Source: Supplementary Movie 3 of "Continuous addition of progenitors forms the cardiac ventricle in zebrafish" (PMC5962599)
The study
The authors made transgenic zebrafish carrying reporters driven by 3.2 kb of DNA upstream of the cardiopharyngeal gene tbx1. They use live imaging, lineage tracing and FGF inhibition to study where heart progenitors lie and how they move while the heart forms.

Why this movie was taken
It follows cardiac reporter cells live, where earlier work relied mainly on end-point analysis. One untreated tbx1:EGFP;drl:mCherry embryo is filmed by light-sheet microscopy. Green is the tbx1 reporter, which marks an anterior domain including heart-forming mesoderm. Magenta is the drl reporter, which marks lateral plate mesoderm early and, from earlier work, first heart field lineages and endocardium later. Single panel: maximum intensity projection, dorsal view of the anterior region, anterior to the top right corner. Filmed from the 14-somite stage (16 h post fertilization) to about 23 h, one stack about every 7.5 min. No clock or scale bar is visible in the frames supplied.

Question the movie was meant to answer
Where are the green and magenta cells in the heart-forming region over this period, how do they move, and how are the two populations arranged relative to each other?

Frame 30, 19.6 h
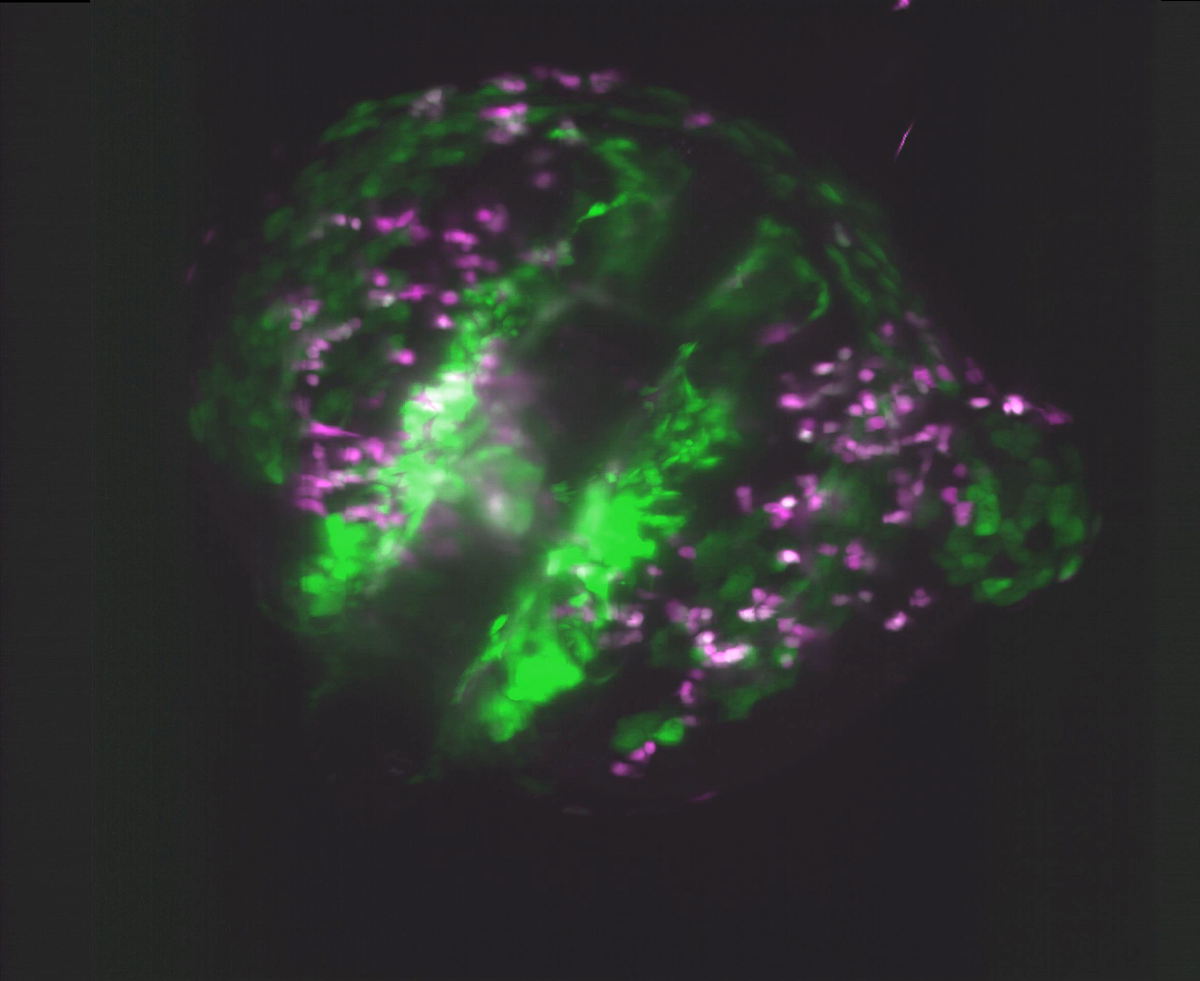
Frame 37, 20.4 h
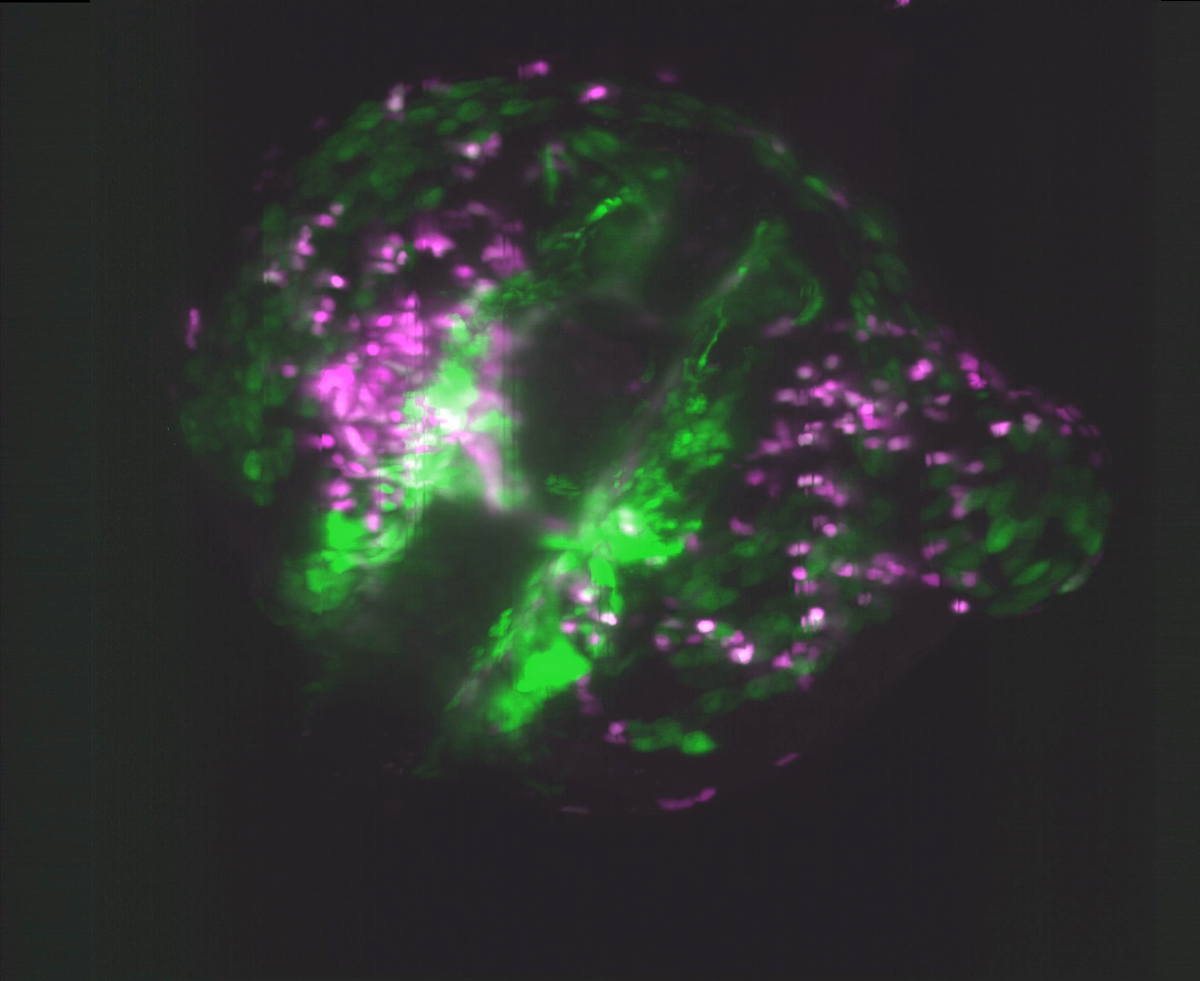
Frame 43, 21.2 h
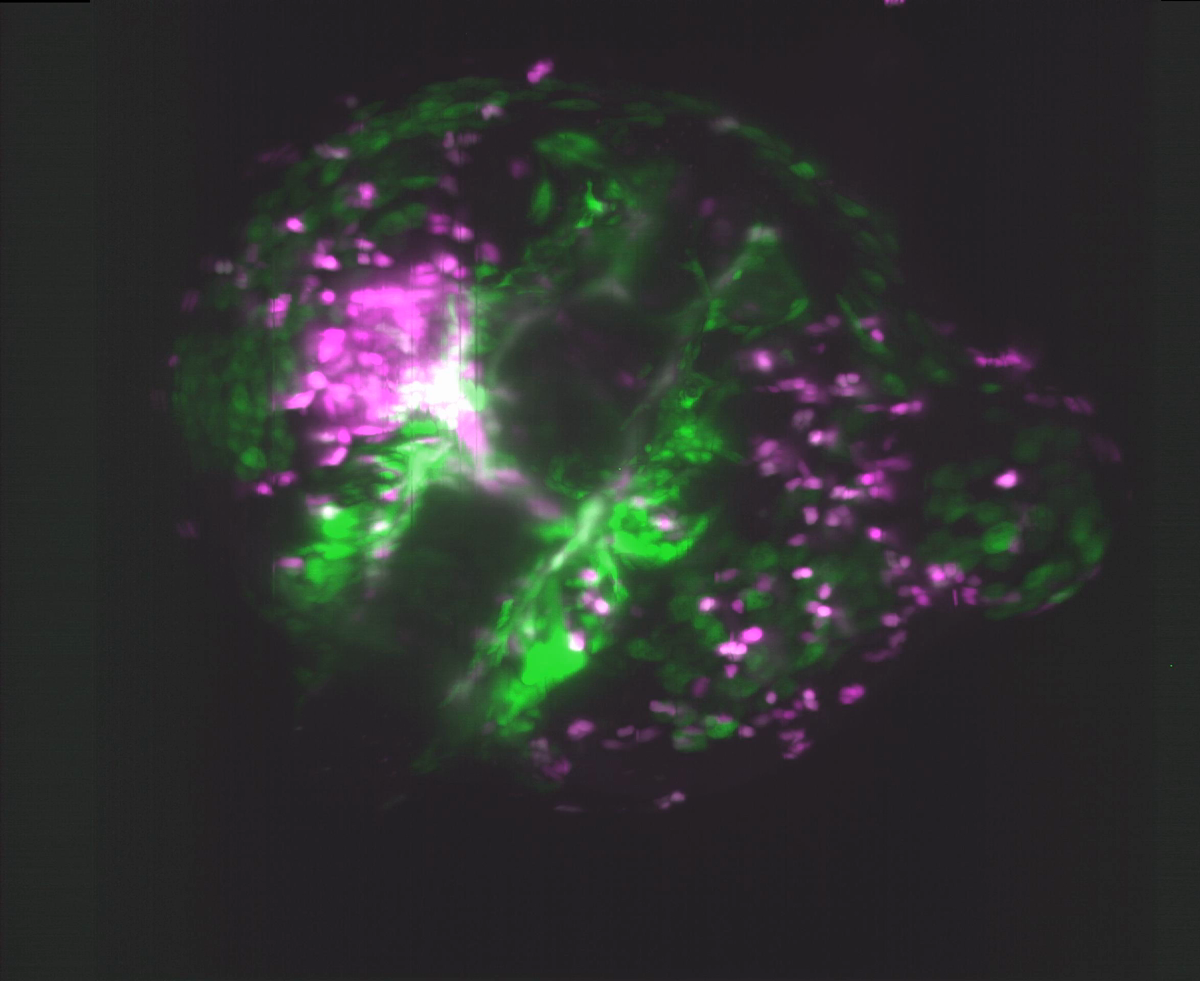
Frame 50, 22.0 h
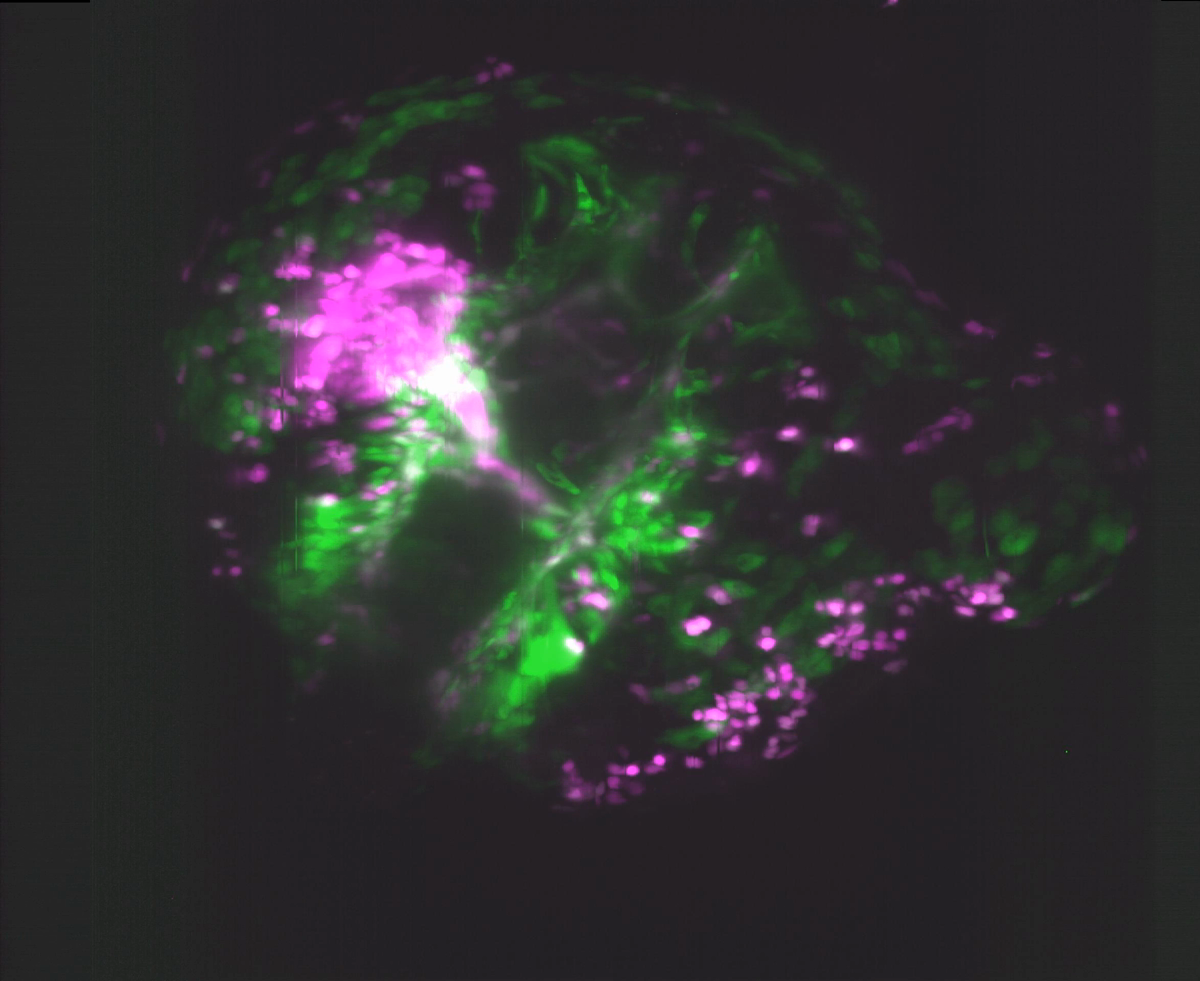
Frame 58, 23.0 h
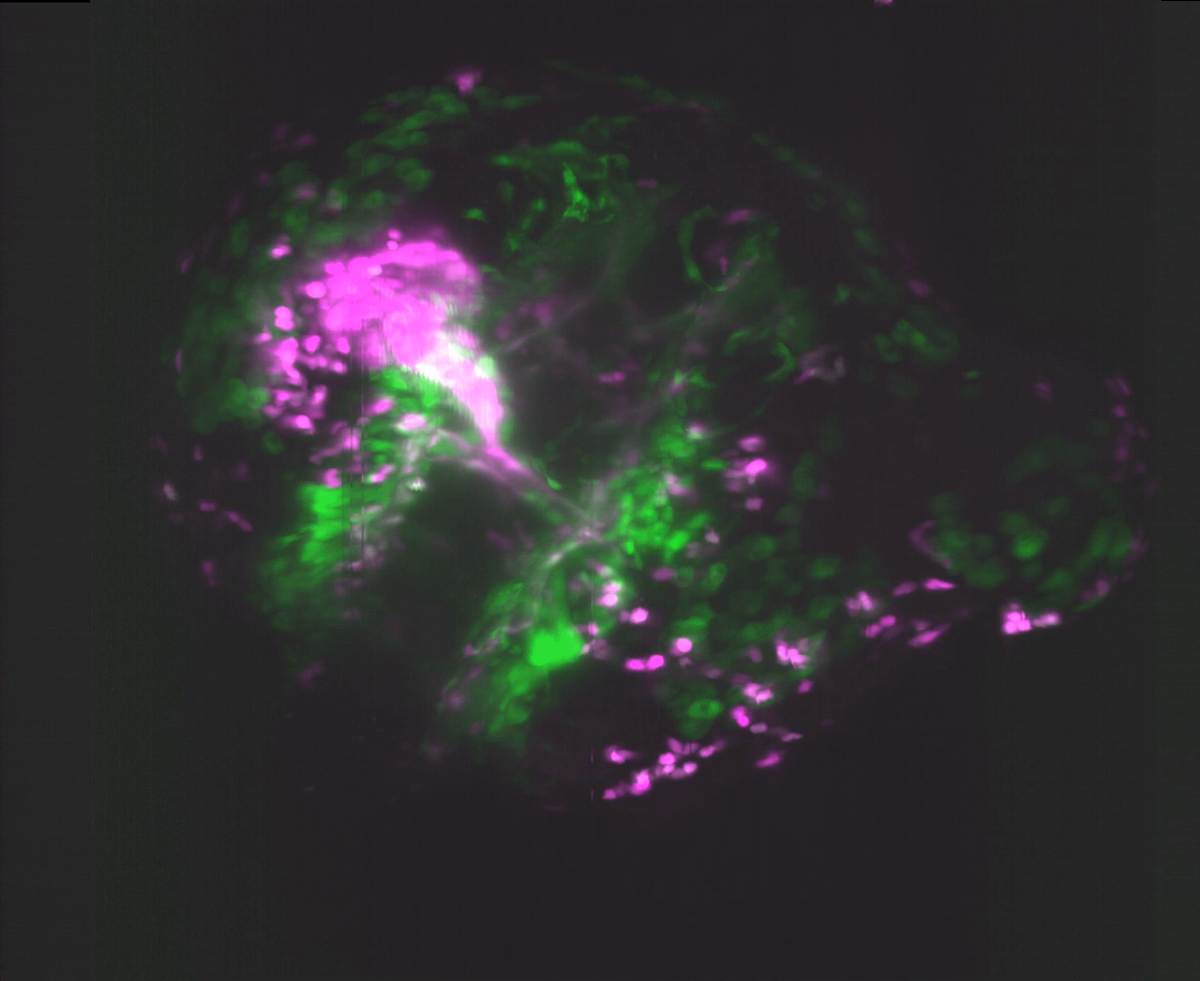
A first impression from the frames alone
Scattered drl cells become sparse on the left as the drl-rich mass forms, so the mass may not be purely heart. Seen: at 19.7 to 20.4 h many separate drl cells cover the left side up to the head rim. The mass builds from about 19.9 h as distinct rounded cells with gaps between them, and by 22 h far fewer separate cells remain anterior to it. Many separate cells remain on the right. Inference: presumed macrophages may gather at the left venous region, or many of the left cells were venous endothelial or first heart field cells from the start. Departure around the yolk, plus a heart brightening in place, is an alternative.

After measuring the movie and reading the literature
Roaming cells thin out beside the forming heart
In one fish embryo, loose labelled cells thin out at the front of the yolk while a bright mass forms on the left where the heart tube lies, but the side without a mass also thins, later, so the thinning does not show that the cells build the mass.

The question is whether loose drl-positive cells gather into the bright mass that forms on the left. The decisive tests could not be made: the movie is a saturated projection with one drl reporter and no depth, and cell tracks at 7.5 min are only modestly better than shifted decoys. So cause and identity are untested, in one embryo.

What is seen is real. Spots in front of the left mass fall from 24.1 to 8.2 per frame in a zone the mass never covers. The mirrored right zone, which has no mass, also falls, from 53.3 to 24.0. The single-channel panels of Fig. 3 show both anterior fields sparse at 22 hpf. Thinning alone therefore does not require a mass to gather the cells.

Timing speaks partly for the first reader. While the mass forms (frames 30-43), the left front loses 32% and the right 5%; the order holds at all thresholds and axis positions tried. This may mean recruitment, displacement by the advancing heart, or cells hidden by it. It is not recruitment by default, because left spots outside the mass do not fall overall (37.2 to 41.0): other left zones gain what the front loses. The right shows no such balance, and dimming in both fronts accounts for part of the loss.

The mass has a plausible source of its own. A dim, packed drl tissue lies under and beside the left stripe before the mass is bright. The paper reads this as the cardiac disk becoming a jogging tube. A myl7 tube occupies the left in other embryos at 24-30 hpf, and drl reporters mark the linear tube even without blood or endothelium in cloche. But light cannot settle it. The 26 cells lost could supply 11-21% of the mass gain, and all 83 outside-left spots 35-65%; the gain is clipped. My earlier 6% was too low.

The loose cells are most likely primitive myeloid cells, because drl reporters mark that group in this mesoderm. Many are still on the yolk at 26 hpf in the control of Fig. 7, so they are not all used up by the mass.

The segmented drl surface has a lumpy fringe, and rounded cells lie along the mass late. They could be endothelial, cardiac or overlying myeloid cells.

Verdict: thinning confirmed, left-only thinning not confirmed but a left lead seen, membership of the mass undecided. Best account, about 65%: an ordinary jogging heart beside ordinary dispersal of early myeloid cells.

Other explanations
Loose cells gather into the mass as a main source (about 12%). For: the earlier left loss, 23/65 tracks ending in the mask, 1-11 entries per sampled frame pair. Against: the mask grows over cells; shifted decoys still link 51-70% (real 69-93%); mean step 0-4 px without a steady pull; 9 of 38 tracks starting in the mass leave it; outside-left spots do not fall; in the middle-threshold bands the far-front left band drops first, 13 to 4 between frames 36 and 40.
The growing, forward-moving heart and stretching tissue displace or hide left cells (about 35% as a contributor, compatible with the best explanation). For: this gives a left lead without recruitment. Against: not measured.
Rounded cells overlie or adhere to the venous fringe (about 45%, compatible). For: lumpy fringe in Movie 4, lateral cluster at frames 52-58. Against: depth unknown.
Left cells are heart or venous precursors (about 15% for proximal cells). For: hand2-positive caudal ALPM cells reach the venous pole. Against: these start caudally.
Reporter dimming, focus or depth (about 15% as main cause; certainly contributes). For: contrast falls in both anterior zones. Against: right-rest contrast stays high (33.7 to 36.8) and loss is also seen at the lowest threshold (26.4 to 12.0 left).

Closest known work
Nearest, PMC4560818 (opened, passages): drl:EGFP in the ALPM covers precursors of cranial endothelium, primitive macrophages and endocardium; Fig. 2 legend marks migrating myeloid precursors at 16 somites; whole linear tube positive at 26 hpf and still positive in cloche. Same reporter family and the same two populations; left as new is only the timing of thinning on the two sides, seen in one embryo. PMC10427629 (opened, passages): rostral blood island neutrophils on the yolk at 20 hpf are nearly all gone from it at 44 hpf, 79% found in the head; later and different cells, and it does not show posterior movement. PMC5995544 (opened, passages): caudal ALPM cells join the venous pole. PMC6710290 (opened, passages): drl overlap with blood and vessel markers. PMC6451432 (listing only). Herbomel 1999 and Bussmann 2007 are cited there but not read (a check failed).

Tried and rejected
Frame-to-frame tracks: too weak for single fates. Counts outside a growing mask: biased. Unmatched left and right zones: replaced by mirrored zones, which weakened my first claim that clearing is simply two-sided. Light budget: the 6% estimate is withdrawn; 11-21% for 26 cells, 35-65% for all, so no exclusion. Size of drl mass (about 25,000 px, roughly 1 um/px) against myl7 tube (about 9,500 um2): different stages, thresholds and saturation, so not used as evidence of macrophages. Search for macrophages on the early heart tube found none.

